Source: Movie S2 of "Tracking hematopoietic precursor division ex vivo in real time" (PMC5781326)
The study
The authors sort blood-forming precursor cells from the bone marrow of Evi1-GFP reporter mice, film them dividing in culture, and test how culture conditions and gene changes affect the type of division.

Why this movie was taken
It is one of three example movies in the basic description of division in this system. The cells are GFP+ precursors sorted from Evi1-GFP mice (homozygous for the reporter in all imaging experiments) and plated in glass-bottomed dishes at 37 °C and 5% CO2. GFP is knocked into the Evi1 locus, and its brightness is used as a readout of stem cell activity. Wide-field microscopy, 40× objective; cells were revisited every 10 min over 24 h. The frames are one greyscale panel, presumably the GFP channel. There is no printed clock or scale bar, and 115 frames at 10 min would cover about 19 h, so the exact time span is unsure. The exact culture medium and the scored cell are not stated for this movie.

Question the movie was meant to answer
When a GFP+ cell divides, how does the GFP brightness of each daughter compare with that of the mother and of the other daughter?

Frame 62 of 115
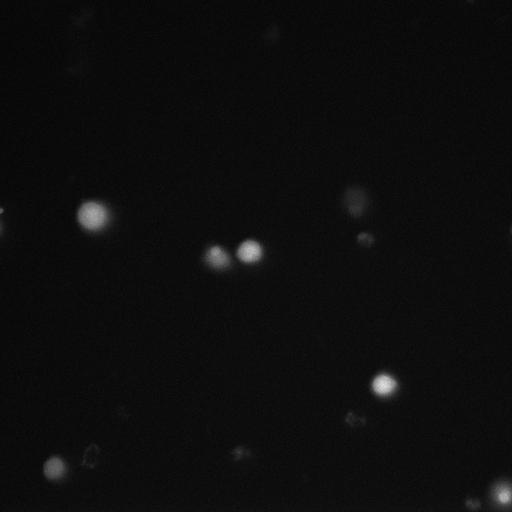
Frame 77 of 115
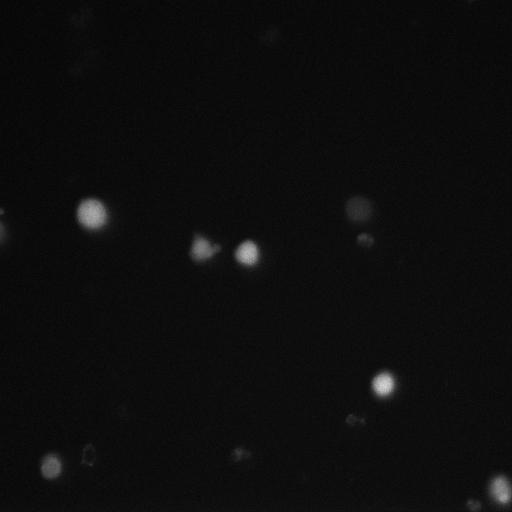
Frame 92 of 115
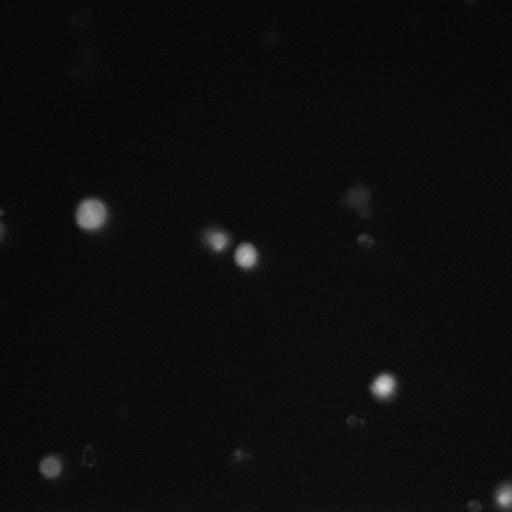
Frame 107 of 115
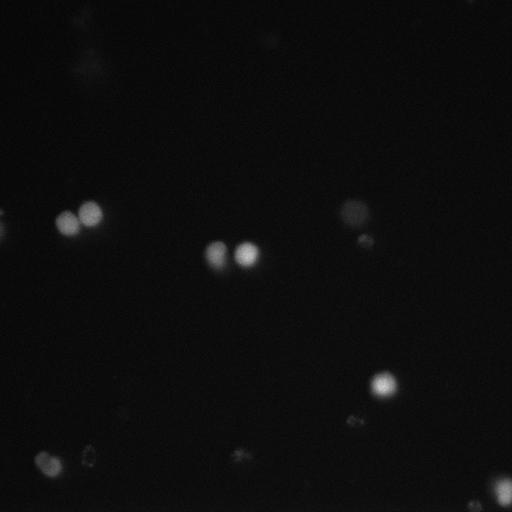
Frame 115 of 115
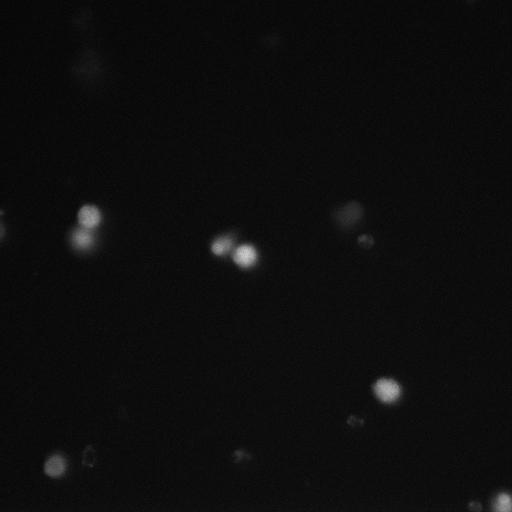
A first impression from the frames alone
One daughter keeps the mother's site while its sister is displaced and circles it. Frames show: the mother holds almost the same position for about 16.5 h. After division, one daughter lies almost exactly on that position and stays there, sharp, to the end. The other is displaced to one side, becomes a haze (frame 111) and re-emerges on another side (frame 115). The stationary cell remnants do not shift, so stage drift does not explain it. A plain symmetric split should put the daughters on either side of the mother's centre. Inference: one daughter may keep the mother's attachment to the dish while its sister hangs from it. The division would then be symmetric in GFP concentration but asymmetric in adhesion. Adhesion molecules anchor blood stem cells to their niche, so this could be an early difference that the GFP readout misses.

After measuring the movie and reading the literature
One sister stays put; the other swings around
In 2 of 2 divisions that could be measured, after a mouse blood-forming precursor divided on glass one daughter-sized cell sat at or near the mother's spot while its sister swung around it; why this happens, and whether it matters for fate, was not tested.

What could not be tested comes first: no film here carries an adhesion marker, follows fate, or offers more than two measurable divisions, so neither cause nor consequence is shown.

What is seen: a precursor in Movie S2 sits on one spot of the dish until it divides. Against four dead-cell remnants that scarcely move, its centre varies by about 1 px over frames 71-99, for a cell 27 px across. It divides between frames 99 and 100. In 16 of 16 later frames a sharp cell lies within 2.7 px of that spot, and its sister averages 20 px away. The sister is left of it at first, then right, overlapping, and below; during frames 110-113 it is blurred while the other is sharp, so it probably passes over the top. It swings, with a still spell at frames 104-106; a full circle is not measured.

What speaks against it: between frames 109 and 110 the sister jumps 31 px, so the sisters could have changed places. Integrated GFP was 1.21 times higher in the site cell before this gap, but 0.85-1.23 after it, where overlap spoils the fit; it does not confirm identity.

Movie S1 gives a second, weaker case: one division, site cell 3 px and sister 19 px from the mother's site on average over 28 frames. I labelled the cells by nearness, which favours this result; the first frame is close to an even split; several fits are poor; and a fixed neighbour may hold the cell. S3 cannot test it. So 2 of 2 measurable divisions, in 2 of 3 films.

The likeliest cause, inferred at about 65%, is mechanical: a small contact must fall under one daughter, and the sister clings to its sibling. One undividing cell in S1 swings about a fixed foot in just this way, and mitotic integrins are known to strengthen cell-cell hold in other cells. A rule deciding which daughter keeps the contact, or unequal inheritance of adhesion, is possible but has no evidence. GFP concentration was nearly equal (1.04).

The source paper scores GFP brightness; the text and Figs 2-5 I looked at do not mention anchorage. The nearest paper opened reports T cells on patterned spots, where one daughter stays anchored and the other leaves. New here is only the setting, and a sister that stays and swings. It is a modest lead: score many divisions with an adhesion marker.

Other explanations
The 65% above divides into: (1) passive geometry, about 53%: a small contact off the division plane must end under one daughter, with no biological rule or lasting difference; (2) regulated unequal inheritance of adhesion, about 12%: nothing here separates it from 1.
3. Motility: both daughters attached but one crawls over its sister, about 15%. For: other cells in the film change shape actively. Against: the sister is mostly round and rises out of focus.
4. The site can be taken by either sister (swap at S2 frames 109-110, or in blurred S1 frames), about 12%. For: 31 px jump in one step, integrated GFP ratio falls from 1.21 to about 0.85-0.89 at frames 110-111. Against: needs a move of about 22 px landing on the old site; fits are unreliable in overlap.
5. A neighbour, hidden cell or pit holds one cell, about 5% for S2, where Fig. 2d DIC shows no extra cell beside what appears to be this mother; more likely for S1, where a fixed neighbour touches it.
6. Stage or focus drift or splicing, about 3%: remnants fixed to about 0.4 px and the site cell stays sharp.

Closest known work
Nearest, opened: PMC3954838. Dividing mouse CD4 T cells on patterned spots; Pattern 2 is one daughter remaining anchored while the other becomes motile and moves away, linked to more asymmetric divisions. Same: one anchored, one displaced daughter. Left as new: blood-forming precursors on a glass-bottomed dish without designed spots (any coating is unstated in what I read), with the sister staying beside its sibling and swinging for hours; 2 divisions.
PMC10104879 (opened): mitotic integrins weaken matrix adhesion and strengthen adhesion to neighbours; vinculin increases adhesion between the two daughters before spreading (HeLa, MDCK). Possible mechanism, not the observation.
PMC5531424 (opened): human CD34+ time-lapse, uropod and round forms, sisters sometimes differing at once. Shape, not position.
PMC13617278 (opened): HSPC podosome-like adhesion to fibronectin; passages read do not deal with division.
Abstract only: PMC4949487, PMC7663432 and PMC6168157.

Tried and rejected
First registration used wrong remnant positions (panel title offset) and gave noise; redone with a planted-shift control. No second division in the main movie was found among the cells looked at; the lower-left cell only becomes lobed from frame 98. Stage drift rejected. S1 three-disc fits are poor in frames 97, 98, 109 and 112-114. Dropped after rechecking: 'S1 28 of 28 frames nearer', because the label was assigned by nearness; and the claim that the staying daughter holds more GFP, because the ratio does not persist in frames 110-115. Tests the claim needs and that could not be run: adhesion marker, detachment or flow, fate of each sister, a chance level from many divisions, and finer time steps over the 109-110 gap.

